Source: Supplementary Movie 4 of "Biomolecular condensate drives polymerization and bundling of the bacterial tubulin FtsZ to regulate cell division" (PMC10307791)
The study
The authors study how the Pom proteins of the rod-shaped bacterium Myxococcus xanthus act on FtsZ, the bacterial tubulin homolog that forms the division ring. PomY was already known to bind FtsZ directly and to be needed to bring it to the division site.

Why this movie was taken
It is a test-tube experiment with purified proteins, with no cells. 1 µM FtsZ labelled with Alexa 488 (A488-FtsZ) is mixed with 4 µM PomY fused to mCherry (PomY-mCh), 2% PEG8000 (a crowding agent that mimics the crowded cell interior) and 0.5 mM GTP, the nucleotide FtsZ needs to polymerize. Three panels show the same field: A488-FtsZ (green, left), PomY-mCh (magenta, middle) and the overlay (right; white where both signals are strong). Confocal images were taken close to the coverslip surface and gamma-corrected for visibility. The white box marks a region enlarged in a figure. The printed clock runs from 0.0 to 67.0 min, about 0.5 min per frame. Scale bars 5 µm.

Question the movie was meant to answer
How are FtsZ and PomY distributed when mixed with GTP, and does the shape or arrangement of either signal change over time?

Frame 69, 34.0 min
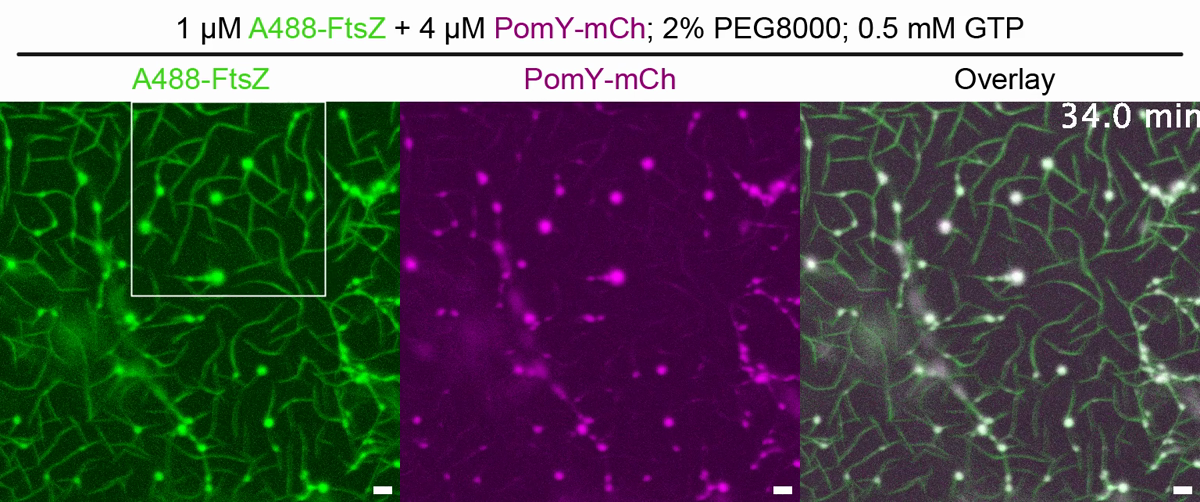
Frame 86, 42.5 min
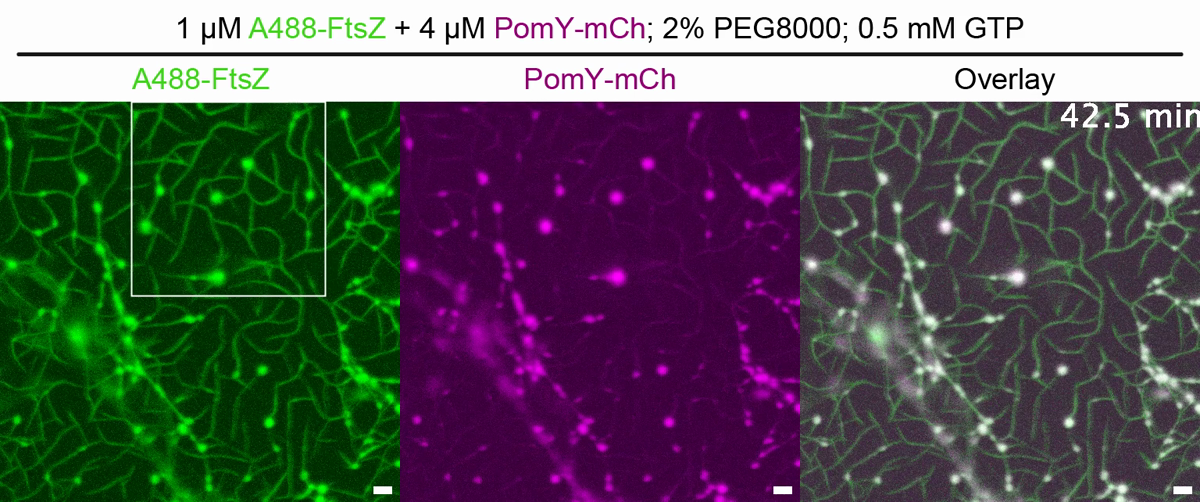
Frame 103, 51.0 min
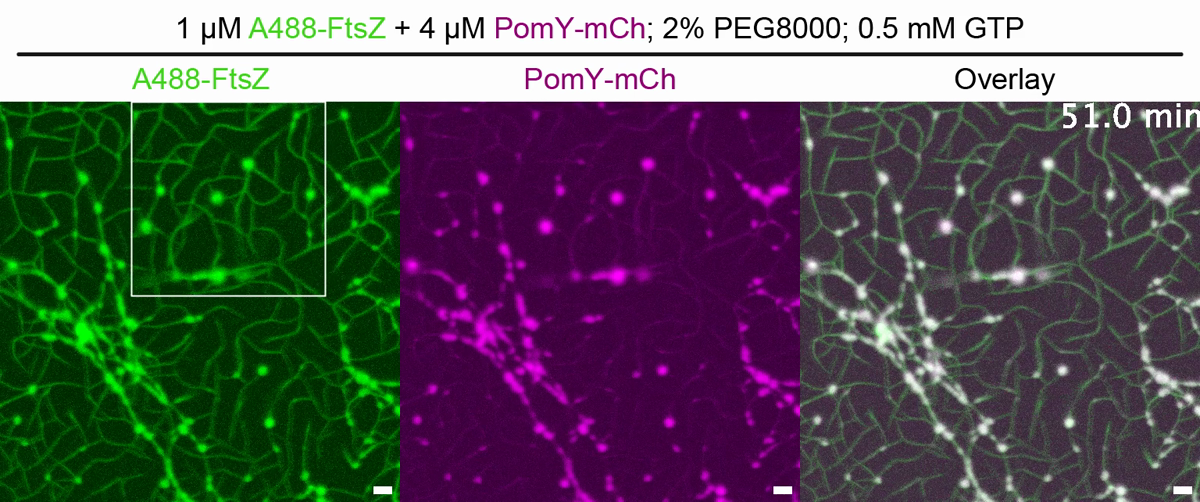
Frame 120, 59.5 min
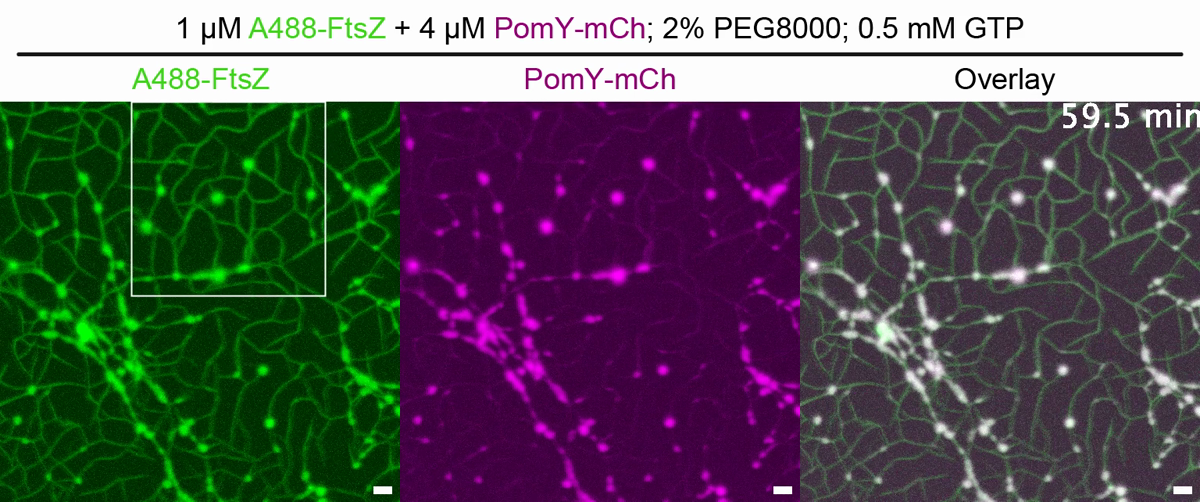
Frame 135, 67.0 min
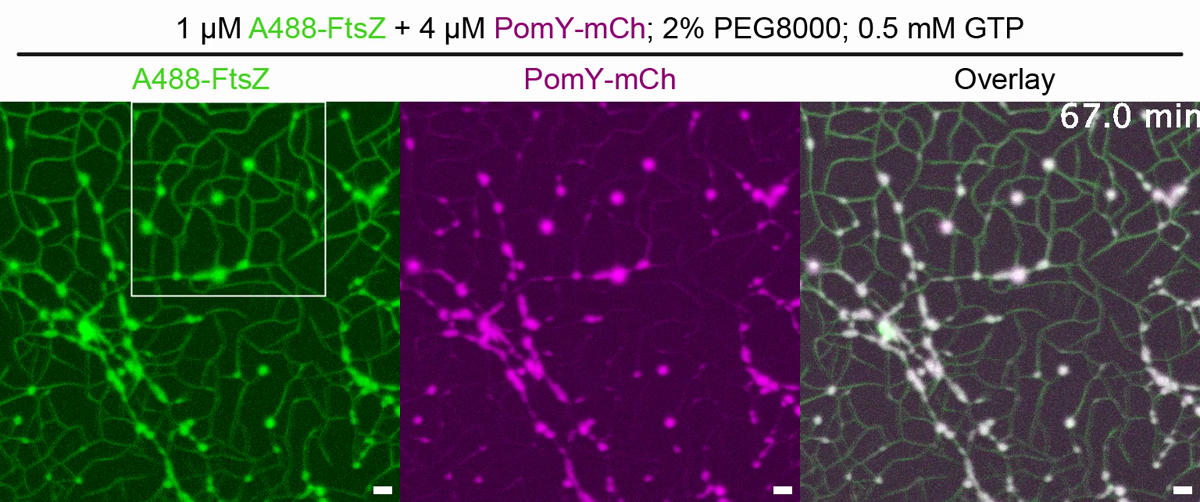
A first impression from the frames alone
A continuous PomY-beaded cable becomes interrupted and ends in thick, blunt segments. Seen: at about 38-42.5 min the cable runs almost unbroken from the beads above the web to the lower cluster. After about 51-57 min a thick, elongated segment ends bluntly short of the lower cluster. The intervening stretch is thin or missing, with only a small isolated piece left in the gap. Higher up, another elongated bead also looks less connected to the beads above it, while a diagonal strand toward the core becomes clearer. Inference: the cable may thin, sever and retract into PomY-rich segments, or FtsZ may switch to neighbouring strands. This would be local loss or tension-driven rearrangement while thin surface bundles persist, which the notes' near-steady picture does not explain. An axial focus shift or strand overlap is the main alternative.

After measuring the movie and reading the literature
Landing strand merges with cable; its link thins
A cable of the bacterial division protein FtsZ seems to break, but frame by frame a second strand lands on it and merges, and at this one site the remaining link thins, looks loose at one end for about four minutes and then joins a neighbouring thread.

FtsZ and PomY build a web of beaded cables that settles onto the coverslip. The first reader saw one cable, continuous at 38-42.5 min, end in a thick blunt piece short of the next cluster, and proposed severing and retraction.

No z-stack over time or raw data exist for this movie, so continuity above the plane, protein amount and tension are untested. What follows is what one plane shows.

The FtsZ link does fade. Along its original line it drops from 80 to 6 above background between frames 85 and 133, and from 89 to 24 if small sideways movement is allowed. This is unusual: of 210 thin-strand pieces across the field, the median kept its brightness and only 5 kept less than 0.6. PomY, in contrast, was already weak there before the change.

The thick segment has another origin. At frames 87-91 a second PomY-rich strand comes into focus beside the cable. Segment PomY rises from 429 to 815 and the tip jumps forward by 9 pixels, then slips back by 3, about 0.8 µm. The segment is two merged strands, not a recoiled end.

Below it, thin legs fan out. The remnant of the old cable looks loose at its top at about frames 120-128, where the neck is 15-17 above background and the leg 32-39. It then meets its neighbour, and one faint strand remains at 132-135. Its brightness overlaps the upper range of random pairs, so final continuity rests mainly on the images. At two other sites, ends that were already free swing and join a neighbour.

At the upper site FtsZ stays traceable although a bundle lands across it, so the break is seen at 1 of 2 claimed sites. That also speaks against landing alone causing link loss, as does a strand elsewhere that dimmed in place.

The paper already reports sedimentation, fusion and alignment of bundles. Its figures of this movie show only the boxed region, which excludes both gaps. Adhering fibres with moving vertices are known in axons, and condensates can stick filaments together; either as the driver here is inference.

The other three movies hold no anchored FtsZ cable network. I judge this a known landing and fusion, followed by one suggestive case of a thin link loosening and rejoining. Z-stack time series with event counts would settle it.

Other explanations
1. Severing and retraction into PomY-rich segments. For: the FtsZ link fades and the neck nearly reaches dark level at frames 122-128. Against: the segment grew by landing; the tip slips only 3 px; PomY was never strong across the gap; a faint strand is visible at the end. About 10% as main account. A small severing of the thin FtsZ leg, without retraction of PomY, is compatible with the best explanation.

2. Local FtsZ loss by depolymerization. For: thinning runs over about 20 min before loosening and exceeds that of almost all other strands. Against: no field-wide loss. Likely contributor, about 40%. GTP was not measured.

3. Link moved or tilted out of the plane. For: single plane, and new strands keep settling. Against: the leg shifts sideways in plane and nearby beads keep their width. About 15%; slight tilt not excluded.

4. Two overlapping strands from the start. Before frame 87 one narrow line is seen; sub-resolution pairs cannot be excluded. About 5%.

5. Bleaching or display rescaling. Background constant, other strands keep brightness. Under 5%.

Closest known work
PMC10307791 (source paper, opened in part): nearest for this system. Same movie; reports sedimentation, fusion and alignment of FtsZ bundles. Left over: the later thinning, loosening and rejoining of one link.

PMC5478281 (axon shaft zippering, opened in part): nearest for the process. Fibres adhere along moving vertices and the network coarsens, explained by tension and adhesion. Differs: axons, with measured forces; here neither is measured.

PMC13308056 (capillary bundling of microtubules by condensates, preprint, opened in part): liquid condensates adhere filaments. A possible physical cause; the passages read show no loosening and rejoining.

PMC6341221 (CaMKII-actin networks, opened in part): crosslinked actin networks, slowly aggregated by crowding. Differs: actin, no condensate beads.

PMC10322149 and PMC10367440 (condensates that bundle actin or microtubules): abstracts in search results only, not opened.

What is left as new is one detach-and-rejoin sequence in FtsZ/PomY.

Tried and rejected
The fixed-line kymograph looked like a break but cannot separate loss from sideways movement. The lower-left cable in a check drifted off its line and was not used as a control. The first tip script stopped on early frames and was rerun. Row-wise peak tracking of the legs was too noisy to give a joining speed. In a check the hand-drawn link line missed the cable (44 instead of 80 at frame 85); it was redrawn in a check. The 11-pixel search window also catches the bright segment and cluster (94 to 55), so the 7-pixel window is quoted. The five strongest losers in the field turned out, on viewing, to be 2 strands that straightened or moved, 2 free ends that joined a neighbour and 1 that dimmed in place. My first submission listed two paper labels that I had not found or opened; they are withdrawn.

